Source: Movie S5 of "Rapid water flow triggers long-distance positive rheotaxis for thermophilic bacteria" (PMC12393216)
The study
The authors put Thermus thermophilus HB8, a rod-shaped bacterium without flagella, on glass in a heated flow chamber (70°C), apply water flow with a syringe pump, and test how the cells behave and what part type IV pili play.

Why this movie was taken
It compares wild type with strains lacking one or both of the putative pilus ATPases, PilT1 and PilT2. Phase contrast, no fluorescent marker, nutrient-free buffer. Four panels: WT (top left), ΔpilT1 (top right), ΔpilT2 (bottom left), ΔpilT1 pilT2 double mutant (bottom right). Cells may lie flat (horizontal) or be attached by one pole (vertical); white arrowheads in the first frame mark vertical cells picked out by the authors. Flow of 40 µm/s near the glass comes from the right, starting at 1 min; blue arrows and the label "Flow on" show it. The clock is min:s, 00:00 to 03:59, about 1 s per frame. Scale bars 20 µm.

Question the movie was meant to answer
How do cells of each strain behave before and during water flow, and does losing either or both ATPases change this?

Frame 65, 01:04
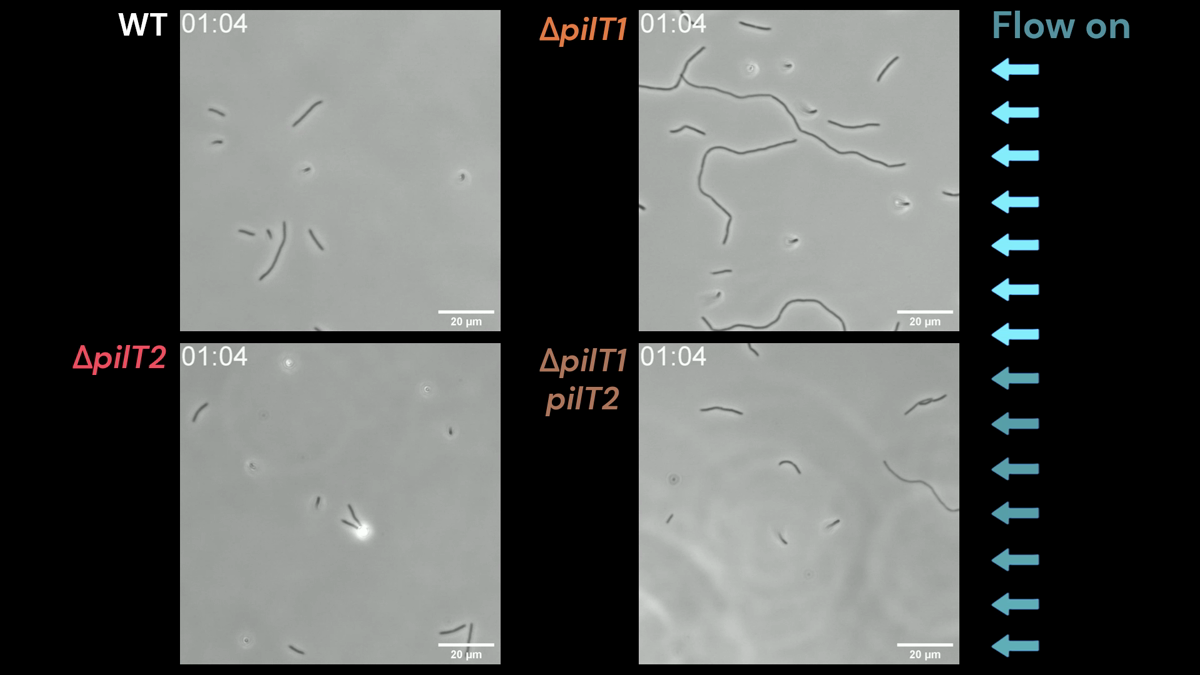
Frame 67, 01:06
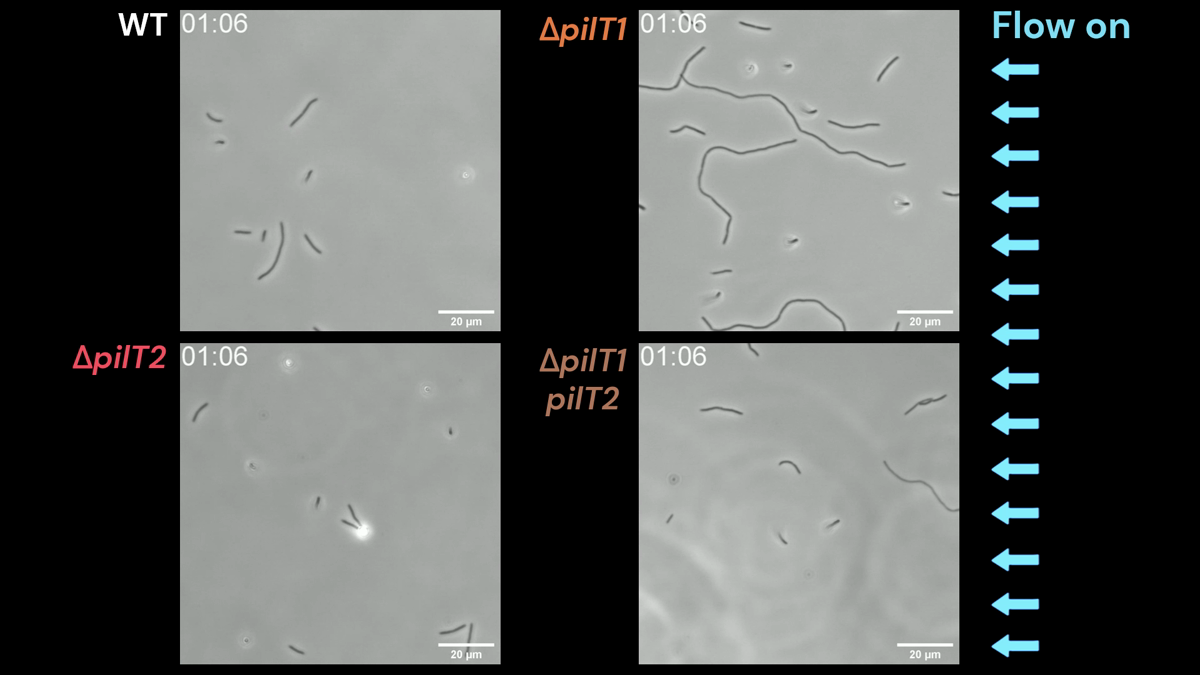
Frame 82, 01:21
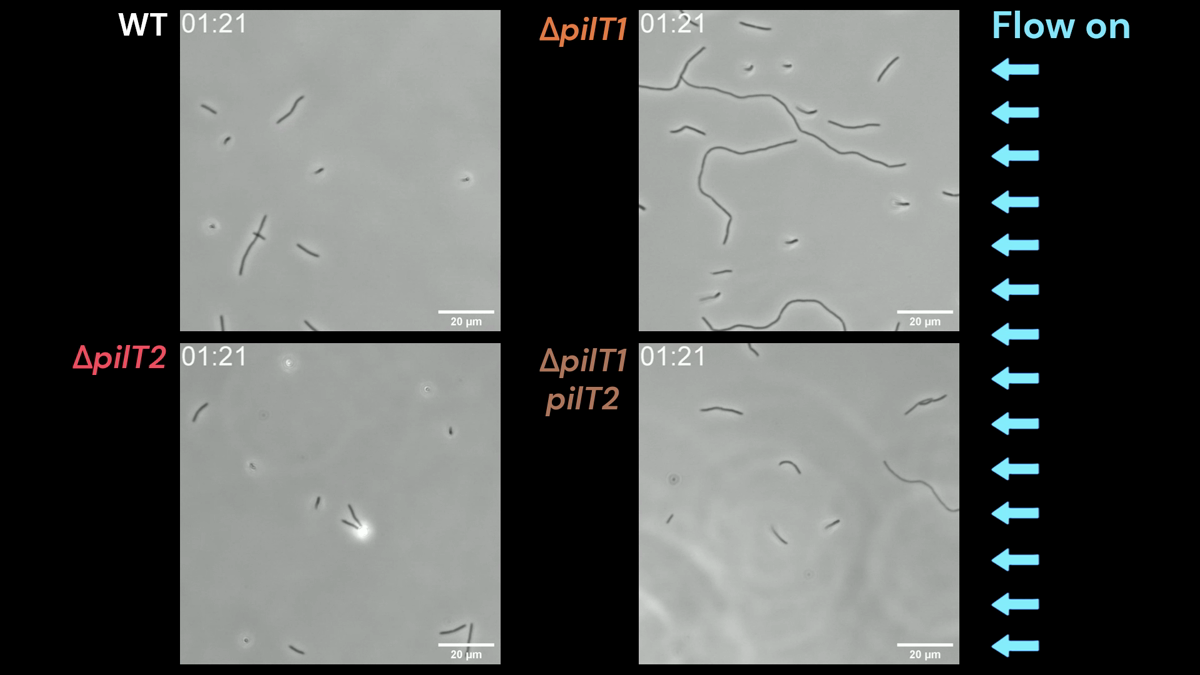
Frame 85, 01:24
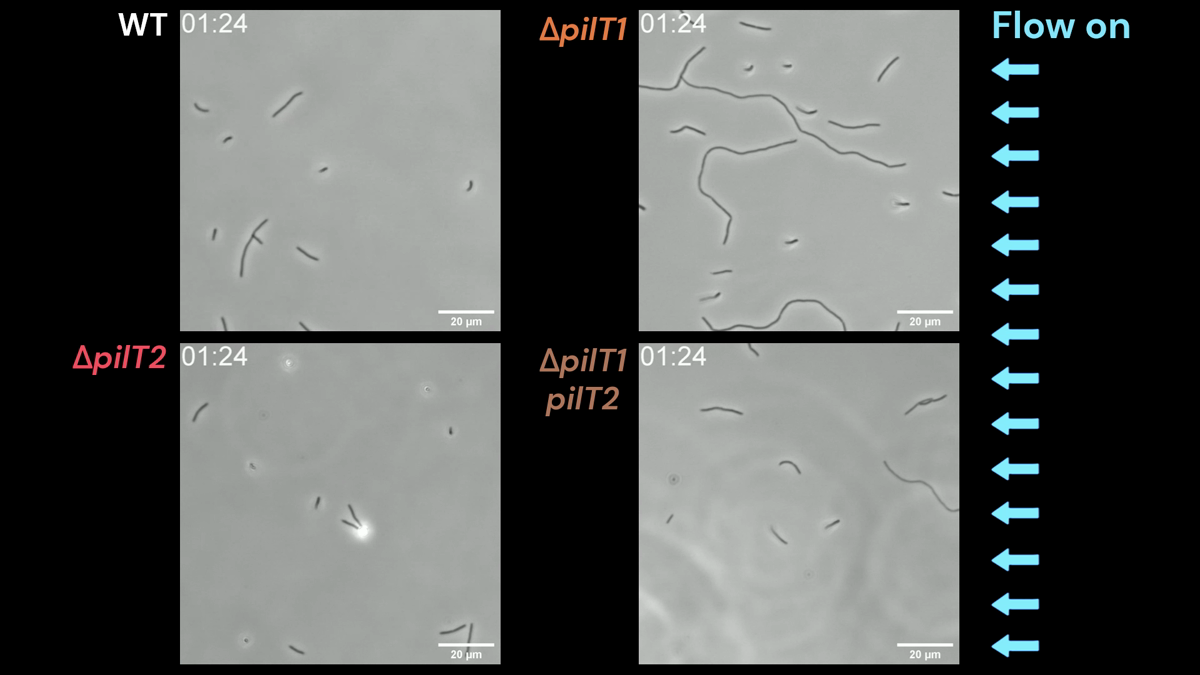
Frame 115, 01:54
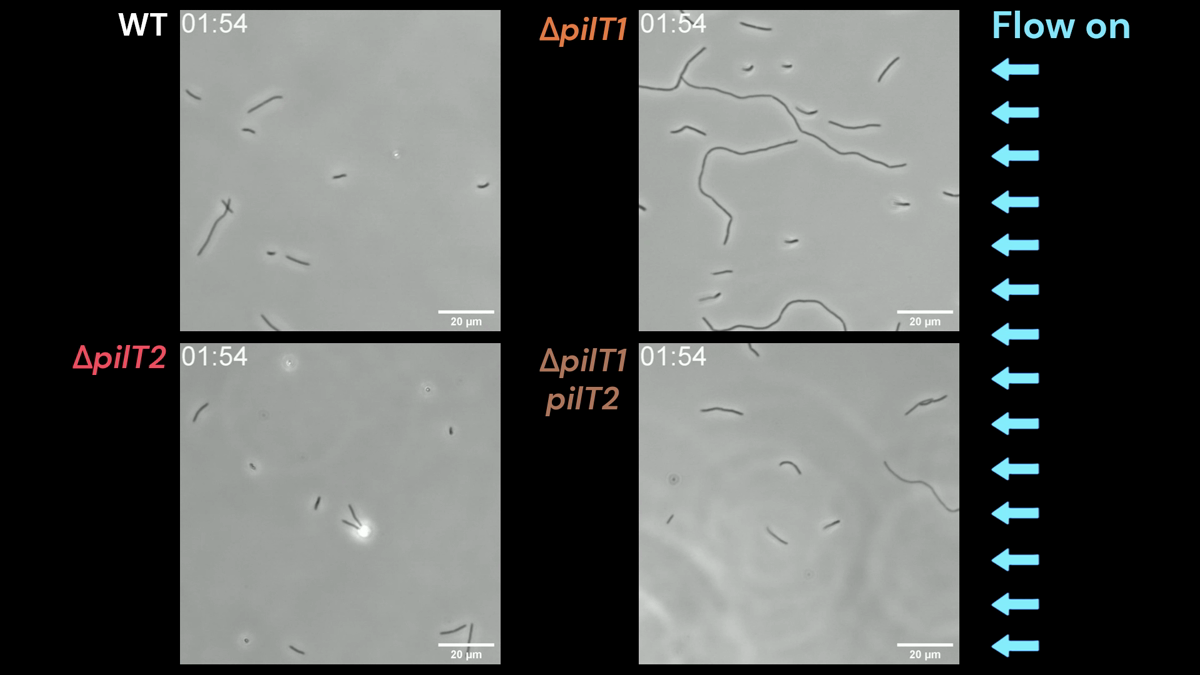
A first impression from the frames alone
One cell reverses from downstream to upstream travel after standing up. Seen: the same rod runs about 10 µm downstream while flat, rises at 01:13-01:15, stops losing ground, then works about 5 µm upstream in a tilted posture with no change in body length. Inference: this within-cell switch separates posture (or which pole grips) from length and genotype, and suggests direction is a reversible mechanical state. The 6 µm rod at the downstream edge (02:24-03:24) may do the same, but it left view, so its identity is uncertain.

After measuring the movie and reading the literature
Flat bacteria stand up, then turn upstream
A hot-spring bacterium sliding downstream while lying flat stood up on its front end, stopped losing ground and then edged upstream for about ten seconds; in one other movie six of seven such cells did likewise, but what turns them is untested.

Does one wild-type Thermus rod change from downstream to upstream travel when it stands up? It does, briefly. What makes it turn is untested: no pili are visible, the controls are not time-matched to flow onset, and the flow-off control has one event.

From 01:00 the rod lies flat and slides about 10 µm downstream, at 49 µm/min in the cleanest stretch. At 01:13 it lifts; phase contrast shows a short spot and at times only a halo. For about 14 s it makes no net progress, then advances at 25-38 µm/min. It gains 3 µm by tracking, about 7 µm by eye, before meeting the long cell at 01:36 and being carried with it. Later frames cannot be used. All seven neighbours measured also shifted toward upstream in the second interval, by less, so part of the change may be a flow-onset transient.

The standing spot coincides with the end that had been leading: 3 px from its extrapolated position, against 19 px for the other end. I infer that flow swung the rear round that pole.

Movie S4, nutrient-free, gives the only wider test. Upright cells averaged +23 µm/min, flat cells -11, agreeing with Fig 1. Nine flat-to-upright events began downstream; two were merges. Of the other seven, all stood nearer the leading pole and six went upstream in the next window; the seventh did so only later. One of the six is partly masked by an arrow overlay. Flat cells that stayed flat turned upstream in 9% of windows. Over all 22 events, 21 were nearer the leading pole, 15 clearly so, but most did not reverse and are weak evidence.

Several measurements go against the reading. One of the six had stopped moving downstream before it stood. Many flat cells change direction without standing. After six upright-to-flat events no cell resumed sustained downstream travel, so reversibility is not supported. Absence in growth medium rests on five upright cells.

The paper reports posture and direction as population classes; I found no within-cell transition or standing pole in the text read or in Figs 1 and 2. Figs 3-5 and S9 were read as legends only. PMC6787227 already says anchored rods flip round the anchor and twitch upstream, and Caulobacter swarmers stand and walk against flow (PMC6581867). This is a new case of a known kind. What is left as new is the sequence itself in Thermus: downstream, standing on the front pole, upstream. Labelled pili and time-matched controls would settle the cause.

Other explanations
1. Flow-onset transient: drag eases on all cells together. For: 7 of 7 WT neighbours shifted upstream after frame 74; many S4 events fall at frames 88-109, 30-50 s after flow onset. Against: focal change is larger; flat cells seldom turned (9.2%, not time-matched). Sole cause about 0.15; likely contributor.
2. Active-pole (polarity) reversal with standing incidental. For: T4P occur at both poles of horizontal cells (paper); flat cells change sign without standing; track 11 stopped before lifting. Against: 7 of 7 stood nearer the pole already leading, but pili are not visible. About 0.15.
3. Tracking swap. For: real before frame 60 and after 96; spoiled two S4 events. Against: frame-by-frame sequence 60-96 with the neighbour visible separately. <0.03.
4. Centroid artefact of lifting. Explains the 13 px downstream jump at frames 73-74, not the later upstream shift of 3-7 um. <0.05.

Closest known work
Nearest: PMC6787227 (opened in passages): says rod-shaped bacteria in flow, anchored at tethering points, 'flip around the anchoring point and twitch upstream', and models it with P. aeruginosa parameters. Same pivot mechanism. Left as new: the observed sequence in Thermus of flat downstream run, standing on the leading pole, then upstream (1 cell in S5, 6 of 7 in S4).
PMC12393216 (source, opened): same posture-direction rule by population, no within-cell change.
PMC6581867 (opened in passages): Caulobacter swarmers stand up by Tad pilus retraction and move against flow; no prior active downstream run in the passages read.
PMC12024867 (opened in passages; review by two of the authors): starts from vertical cells that align with flow and go upstream.
PMC10519157 (abstract only): polarity control in P. aeruginosa.

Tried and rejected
Body length alone as posture marker gave mostly merges and mixed signs; replaced by brightness plus length and checked by eye. Sign changes of any sort in S4: 40 downstream-to-upstream, 32 the reverse, many in flat cells or clumps, so standing is not required for turning. Reversibility not supported: 0 of 6 upright-to-flat events gave sustained downstream travel. Flow-off control too small: 1 event, still downstream. Nutrient-rich: 1 flat-to-upright event, in a cell that was not moving (+3 to +1 um/min), so absence there rests on few upright cells (5). Tracks 0 and 24 rejected as merges.

